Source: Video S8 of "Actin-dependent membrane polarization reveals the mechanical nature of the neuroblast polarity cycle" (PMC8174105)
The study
The authors image neuroblasts (neural stem cells) in brain explants from third-instar larvae by spinning-disk confocal microscopy, and ask how the plasma membrane and the polarity protein aPKC behave during division.

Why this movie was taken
It examines the membrane of a neuroblast expressing RNAi against aPKC. Left, GFP-aPKC (grey); middle, mCherry-PH (grey), which binds the plasma membrane lipid PI(4,5)P2 and is driven in the neuroblast lineage by worniu-GAL4; right, merge, GFP-aPKC green and mCherry-PH magenta. The printed clock (minutes:seconds) runs from -04:20 to 20:20; zero is probably nuclear envelope breakdown, as in related videos. The methods give one stack every 20 s. No scale bar is visible.

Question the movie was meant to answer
What do the neuroblast membrane and the GFP-aPKC signal look like under aPKC RNAi, and how, if at all, do they change over time?

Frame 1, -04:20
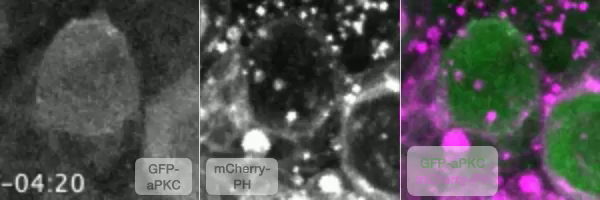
The large cell in the centre is a larval brain neuroblast, a stem cell that divides unequally to renew itself and bud off a small ganglion mother cell. From other work, aPKC with Par-6 and Par-3/Bazooka gathers at the apical cortex in mitosis and drives fate determinants such as Miranda toward the basal side. In normal neuroblasts, the apical membrane also becomes enriched in folds and protrusions, and actomyosin-driven cortical flows carry membrane and aPKC together toward the apical pole. The study's movie captioned aPKC RNAi is a different recording that shows only GFP-PH, so the RNAi label probably does not belong here and no knockdown should be assumed.

The neuroblast is probably in prophase, if zero marks nuclear envelope breakdown: GFP-aPKC fills it but is slightly weaker in the middle, where an intact nucleus would lie. There is only a slight, patchy edge enrichment at one end and no strong crescent, which fits a cell not yet polarised. mCherry-PH marks its surface faintly and in patches, while a neighbouring large cell, probably another neuroblast, has a much clearer rim, and smaller adjacent cells, perhaps its progeny, are also labelled. The very bright mCherry spots are probably endolysosomal accumulations or debris rather than plasma membrane.

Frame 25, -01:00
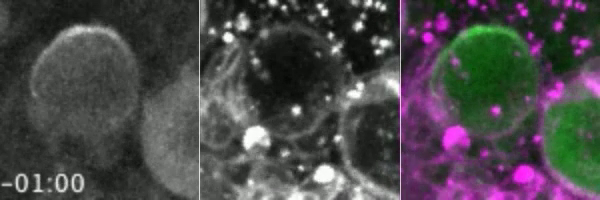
The neuroblast is polarising and rounding up for mitosis. GFP-aPKC, nearly uniform at first, begins to line one pole by about -03:20, and that lining sharpens into a continuous crescent by -01:00, reaching partway down one flank. The pole is therefore apical. Over the same minutes the tapered cell becomes almost spherical, which in other mitotic cells reflects rising cortical tension and loosened attachments.

Cytoplasmic GFP-aPKC falls by about 15%, somewhat more than in the neighbouring large cell (about 10%), so recruitment from the cytoplasm, probably through Par-3/Bazooka and Par-6, is likely building the crescent. That agrees with other work, in which prophase recruitment forms apical patches and coordinated cortical flow starts only about 90 s before nuclear envelope breakdown (PMC6524966); flow may therefore have begun by the end of this interval. The neighbouring cell stays diffuse, so polarisation follows this cell's own cycle.

mCherry-PH now traces a thin, more continuous outline. The apical stretch brightens only modestly, by roughly a fifth since -03:40, far less than aPKC; the stronger layered membranes along one flank may belong to adjacent cells.

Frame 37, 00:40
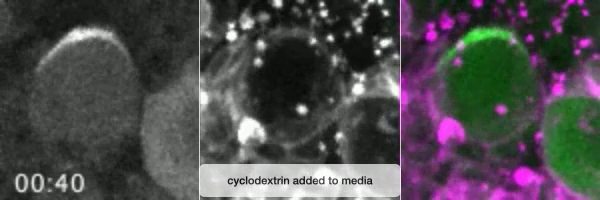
The aPKC at the neuroblast's cortex is now being concentrated into a compact apical cap. The thin crescent thickens and brightens from -00:40, while the lining that ran down one flank retreats to the apical shoulder by 00:40, so the cap's area shrinks by about a third from -00:20. Loss at the edge alongside gain at the pole fits cortical flow carrying aPKC apically, as known from normal neuroblasts, though detachment at the flank could contribute. The membrane follows: mCherry-PH under the cap brightens by a further quarter or so, making a faint apical band that fits membrane gathering with aPKC.

The nuclear envelope is probably breaking down. The central zone, slightly poorer in GFP-aPKC until 00:00, matches the surrounding cytoplasm by 00:40, and entry of aPKC into the nucleus is used elsewhere to time that event (PMC6524966).

The caption shows cyclodextrin entering the medium from about -00:40. Cyclodextrin extracts membrane cholesterol, testing whether membrane organisation supports polarity. The cap was already forming, and the neighbouring large cell stays diffuse, so coalescence is probably cell-cycle driven, not drug-induced. Cholesterol loss may need more time to show an effect.

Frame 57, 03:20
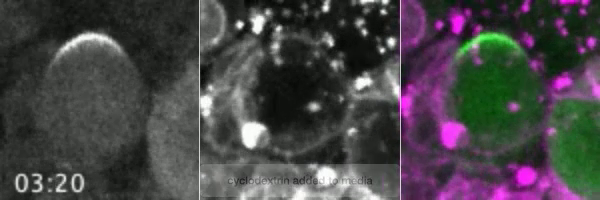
The neuroblast has passed nuclear envelope breakdown and holds a compact apical aPKC cap, probably in prometaphase or metaphase. GFP-aPKC rises by about a fifth in the middle of the cell between 00:20 and 01:40, until the centre is brighter than the surrounding cytoplasm, as expected when cytoplasmic protein floods the former nuclear space. The peripheral cytoplasm barely changes, so this is probably entry into that space rather than release from the cortex.

The cap finishes compacting by about 01:20 and then holds nearly constant area, thickness and brightness to 03:20, matching the stable cap of normal metaphase neuroblasts (PMC6524966). Its longer arm shortens and it becomes more evenly centred on the pole, while the cell goes from nearly round to slightly elongated along its apical-basal axis. Continued apical flow could centre it, but so could the narrowing of the apical shoulder.

The apical mCherry-PH rim stays brighter than before polarisation, so several minutes of cyclodextrin have not visibly broken the plasma membrane, dispersed its apical enrichment or abolished polarity. Either depletion is still incomplete, or an established cap tolerates it. No furrow is evident, and the neighbouring large cell remains unpolarised.

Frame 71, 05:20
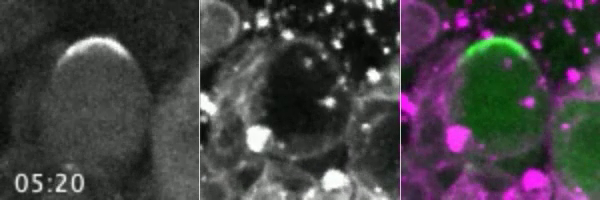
The neuroblast is maintaining its apical aPKC domain, probably in metaphase, with the cell body still elongated, no furrow and little GFP-aPKC along the flanks. The cap's brightness at the pole is steady and its thickness only fluctuates, but from about 04:00 its edge starts to creep outward over one shoulder. Continued binding to Par-6 and Par-3/Bazooka at the cortex could retain aPKC even as inward flow slows.

The membrane beneath the cap is less static. An mCherry-PH-rich cluster at one apical shoulder separates into two bodies around 04:40, and a fainter body then lies just inside the apical cortex. A short membrane streak also appears along the opposite flank at 04:20 and is a small spot by 05:20. These could be folds, internalised membrane, or structures crossing the focal plane; cholesterol extraction can itself promote endocytosis in other cells (PMC6067860), but the cluster was present before the drug. The apical mCherry-PH rim is weak next to aPKC yet keeps the extra brightness it gained as the cap formed, so the apical membrane domain has not visibly dissolved in cyclodextrin.

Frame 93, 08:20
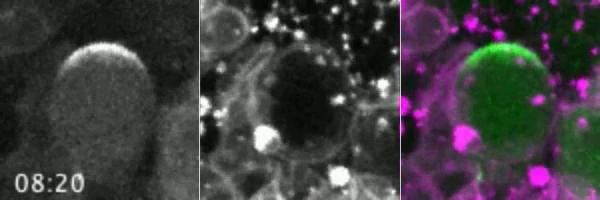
The neuroblast is still polarised, but its apical aPKC domain is slowly widening rather than tightening. From 05:20 the cap reaches progressively farther over one apical shoulder while its other edge stays nearly fixed, and by 08:20 it is a broader dome covering about a third more area, with sides that fade more gradually. The pole is as bright as before, so aPKC is spreading without visible loss from the cortex. The apical pole also settles inward and broadens, leaving the cell a little less elongated.

Weaker apical flow or cortical tension could let aPKC spread, and the changed shape or focal plane could also widen the cap. A cyclodextrin effect is possible but not needed: in another movie of this study with no treatment caption, the cap likewise widens for several minutes before dispersing abruptly. With no furrow or chromosome label, the stage cannot be fixed.

mCherry-PH still outlines the cell and stays raised at the apical pole, while the rim along the layered flank becomes easier to follow. Some internal membrane bodies persist. Cholesterol extraction has therefore not visibly ruptured the membrane, and aPKC is retained apically.

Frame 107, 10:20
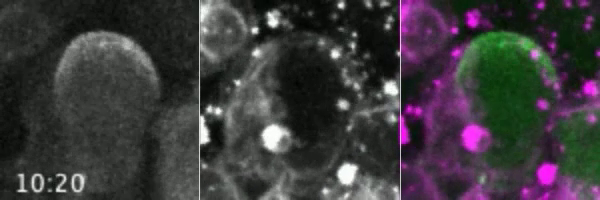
The neuroblast is probably entering anaphase, and its apical aPKC cap and apical membrane domain are dispersing together. The change is gradual until 09:20, then faster: from 09:40 to 10:20 GFP-aPKC extends down both flanks while the pole dims by more than half and becomes patchy. The cap's summed signal hardly changes as its area grows by about 60% from 09:00, so spreading, rather than release into the cytoplasm, accounts for most of the dimming. The cell also lengthens at both ends, and its sides draw in slightly below the broad apical dome, perhaps the first sign of a furrow.

mCherry-PH at the pole falls at the same time, losing more than half of its brightness above the interior between 09:00 and 10:20, while other labelled tissue does not dim in step. In normal neuroblasts, apical flow reverses after anaphase onset, aPKC moves toward the furrow (PMC6524966) and the apical PH signal drops as that cortex expands (PMC10331462). The relaxation seen by 08:20 was therefore more likely a prelude to anaphase than a drug effect. The membrane stretches without rupture, and neighbouring membranes beside the narrowing flank shift and blur together. Cyclodextrin has not blocked this change.

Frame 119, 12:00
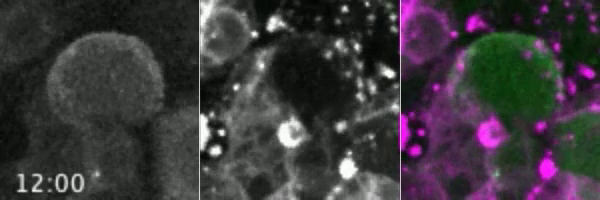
The neuroblast is in cytokinesis, dividing unequally despite cyclodextrin. Both flanks begin to pinch at about 11:00, and a clear waist follows from 11:20. By 12:00 a broad, rounded apical daughter, the future neuroblast, sits above a much narrower basal one, presumably the ganglion mother cell. The apical part widens while the basal part narrows, fitting actomyosin constriction at a basally displaced furrow, with cytoplasm probably pushed apically. Abscission cannot be judged here.

GFP-aPKC changes from a dimming cap to a thin, weak lining that runs around the apical daughter toward the furrow, while the basal daughter shows no clear cortical rim. Flow toward the furrow could produce this, with dilution over a wider cortex and cortical release adding to the dimming; aPKC is still segregated.

mCherry-PH faintly outlines the basal daughter's flank as it moves inward. The bright hollow body follows the constricting side, so it probably lies in adjoining tissue. Any cholesterol lost has not prevented furrow ingression.

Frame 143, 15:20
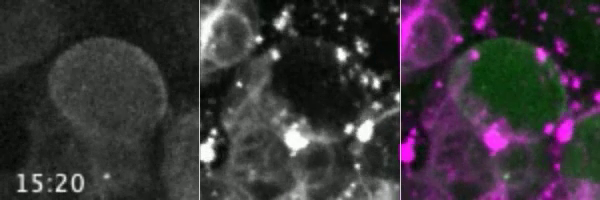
The neuroblast is completing its separation from the ganglion mother cell and leaving its mitotic, polarised state. From about 13:00 an mCherry-PH boundary begins to appear beneath the large daughter, and by 13:40 to 14:40 it is a nearly continuous band above the small, rounded basal cell, still brightening to about 15:00. Two apposed new membranes at the closed or nearly closed furrow would look like this; abscission itself cannot be seen. Membrane can therefore still be deployed at the division site after many minutes of cyclodextrin.

GFP-aPKC becomes a thin rim with no apical cap, now a little stronger on the flanks than at the former apical pole, as flow toward the furrow would leave it. The rim keeps weakening at the pole while cytoplasmic GFP stays about level, which fits aPKC disengaging from the cortex on mitotic exit; the neighbouring large cell dims slightly, so some bleaching or focus change remains possible. The neuroblast changes from round to a slanted oval, perhaps as cortical tension falls and neighbours press in.

The bright hollow body fills in, and another reaches the boundary's far edge by 15:20; both probably belong to surrounding tissue.

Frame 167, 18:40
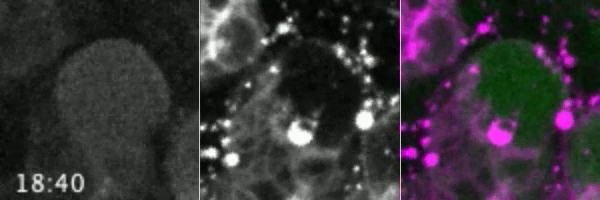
The neuroblast has largely lost its cortical aPKC and is settling into an interphase-like state. The thin GFP-aPKC rim is still visible at 15:20 and weakens through 16:20–17:20; it disappears first from the former apical pole, leaves a faint trace on one flank, and is barely distinguishable from the cytoplasm by 18:40. The interior and the neighbouring large cell hold nearly constant GFP over these minutes, so bleaching does not explain the loss. Detachment as mitotic kinases switch off would do this, and in normal neuroblasts the remaining cortical patches also fade after telophase (PMC6524966). Cyclodextrin could contribute, but the order of events matches normal exit from mitosis.

The neuroblast also relaxes basally. Its lower end, rounded at first, lengthens into a broad stalk mainly after 17:20, and the mCherry-PH boundary with the ganglion mother cell shifts basally with it, while that daughter's round outline becomes flatter and harder to follow. Falling cortical tension and pressure from neighbours could reshape both cells. GFP-aPKC no longer separates them clearly, but the membrane band persists, which argues against furrow regression without excluding it.

The hollow bright body now indents the neuroblast's basal flank, while membrane elsewhere remains intact.

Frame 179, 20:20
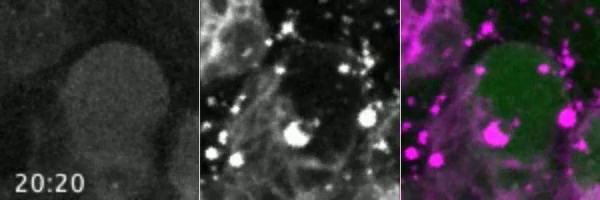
The neuroblast stays in its unpolarised, interphase-like state: GFP-aPKC is diffuse, with no convincing cortical rim and no new apical cap. This is expected between divisions, so it cannot show whether cyclodextrin would prevent the next round of polarisation.

Basal relaxation continues slowly. The mCherry-PH band above the ganglion mother cell shifts a little farther basally from 19:20 to 20:20, while the neuroblast's dome narrows slightly and its neck becomes smoother. Low post-mitotic tension and pressure from neighbours could move cytoplasm into the basal end, although focal drift may contribute. By 20:20 a faint membrane line curves from this band up the neuroblast's flank, supporting a persistent boundary rather than furrow regression.

The bright body still presses into the basal flank, and small membrane clusters rearrange outside the cell without visible rupture. In this cell, the aPKC cycle and unequal cytokinesis therefore proceeded despite cyclodextrin; without a cholesterol readout or a matched control, subtler effects on cap strength or timing remain possible.

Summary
A neuroblast divides asymmetrically by concentrating aPKC at its apical cortex; from other work, aPKC then excludes fate determinants, and the smaller basal daughter inherits them. Here GFP-aPKC was nearly uniform at -04:20, lined the apical pole by -03:20 and had formed a compact cap by 00:40 as the cell rounded. Its retreat from one flank fits apical cortical flow after earlier recruitment. GFP-aPKC filled the centre of the cell between 00:20 and 01:40, supporting nuclear envelope breakdown near clock zero. The on-screen caption shows cyclodextrin entering the medium from about -00:40, after polarisation began. The cap held steady to about 03:20, widened without dimming to 08:20 and dispersed down both flanks from 09:40 to 10:20 as the cell lengthened. The apical mCherry-PH rim brightened as the cap formed and dimmed as it dispersed. Pinching began at about 11:00, and by 12:00 a large apical and a small basal daughter were distinct. An mCherry-PH band appeared between them from about 13:00. By 15:20 only a thin GFP-aPKC rim remained, weakest at the former pole, and by 20:20 GFP-aPKC was diffuse. Interior GFP stayed level during this last loss, so bleaching does not explain it.

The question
This movie does not answer the aPKC RNAi question: its caption identifies cyclodextrin treatment, and the study's movie captioned aPKC RNAi is a separate recording showing GFP-PH alone. It partly answers what happens under cyclodextrin. The neuroblast kept an apical GFP-aPKC cap (03:20, 08:20), dispersed it, divided unequally (12:00) and lost its cortical aPKC (15:20–20:20). Its mCherry-PH outline stayed unbroken. The apical rim was weak but rose by roughly half as the cap formed, stayed raised to 09:00 and lost more than half of that signal by 10:20, the same order as in normal neuroblasts (PMC10331462). Internal membrane bodies changed around 04:40–05:20, with no clear link to the drug. One cell, late addition relative to polarisation, no cholesterol readout and no matched control leave subtler effects unresolved.

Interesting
Apical mCherry-PH rises and falls with the aPKC cap (00:40, 10:20) despite cyclodextrin. An apical membrane store may still gather with aPKC and be spent as the cortex expands in anaphase. Confidence is moderate: the rim is weak, and focus or slight GFP bleed-through could add to it. Full-volume imaging with a second membrane marker, and cyclodextrin added well before cap formation, would test this.

The cap widened about 1.3-fold between 03:40 and 09:00, before furrowing. A cell in another movie of the study with no treatment caption widened its cap more, about 1.7-fold, before dispersing around 15 minutes after nuclear envelope breakdown. Slackening apical flow or tension before anaphase is therefore likelier than a drug effect, though published caps stayed stable for about four minutes from shortly after breakdown (PMC6524966). The widening is clear, its cause uncertain. Imaging myosin and chromosomes with vehicle controls, plus cortical laser cuts, would separate these.

A small GFP-aPKC spot lies at the ganglion mother cell's basal edge at 15:20, and a similar spot sits at the mother cell's basal side from about 01:40 to 07:40, before any furrow. If it is one structure, it predates this division. It could be a midbody remnant of the previous one, which in other work is often inherited by the ganglion mother cell (PMC6138640), an aPKC-rich contact between progeny, or debris. Confidence is low. Co-imaging with a midbody marker and Par-6, while tracking lineage, would test these possibilities.

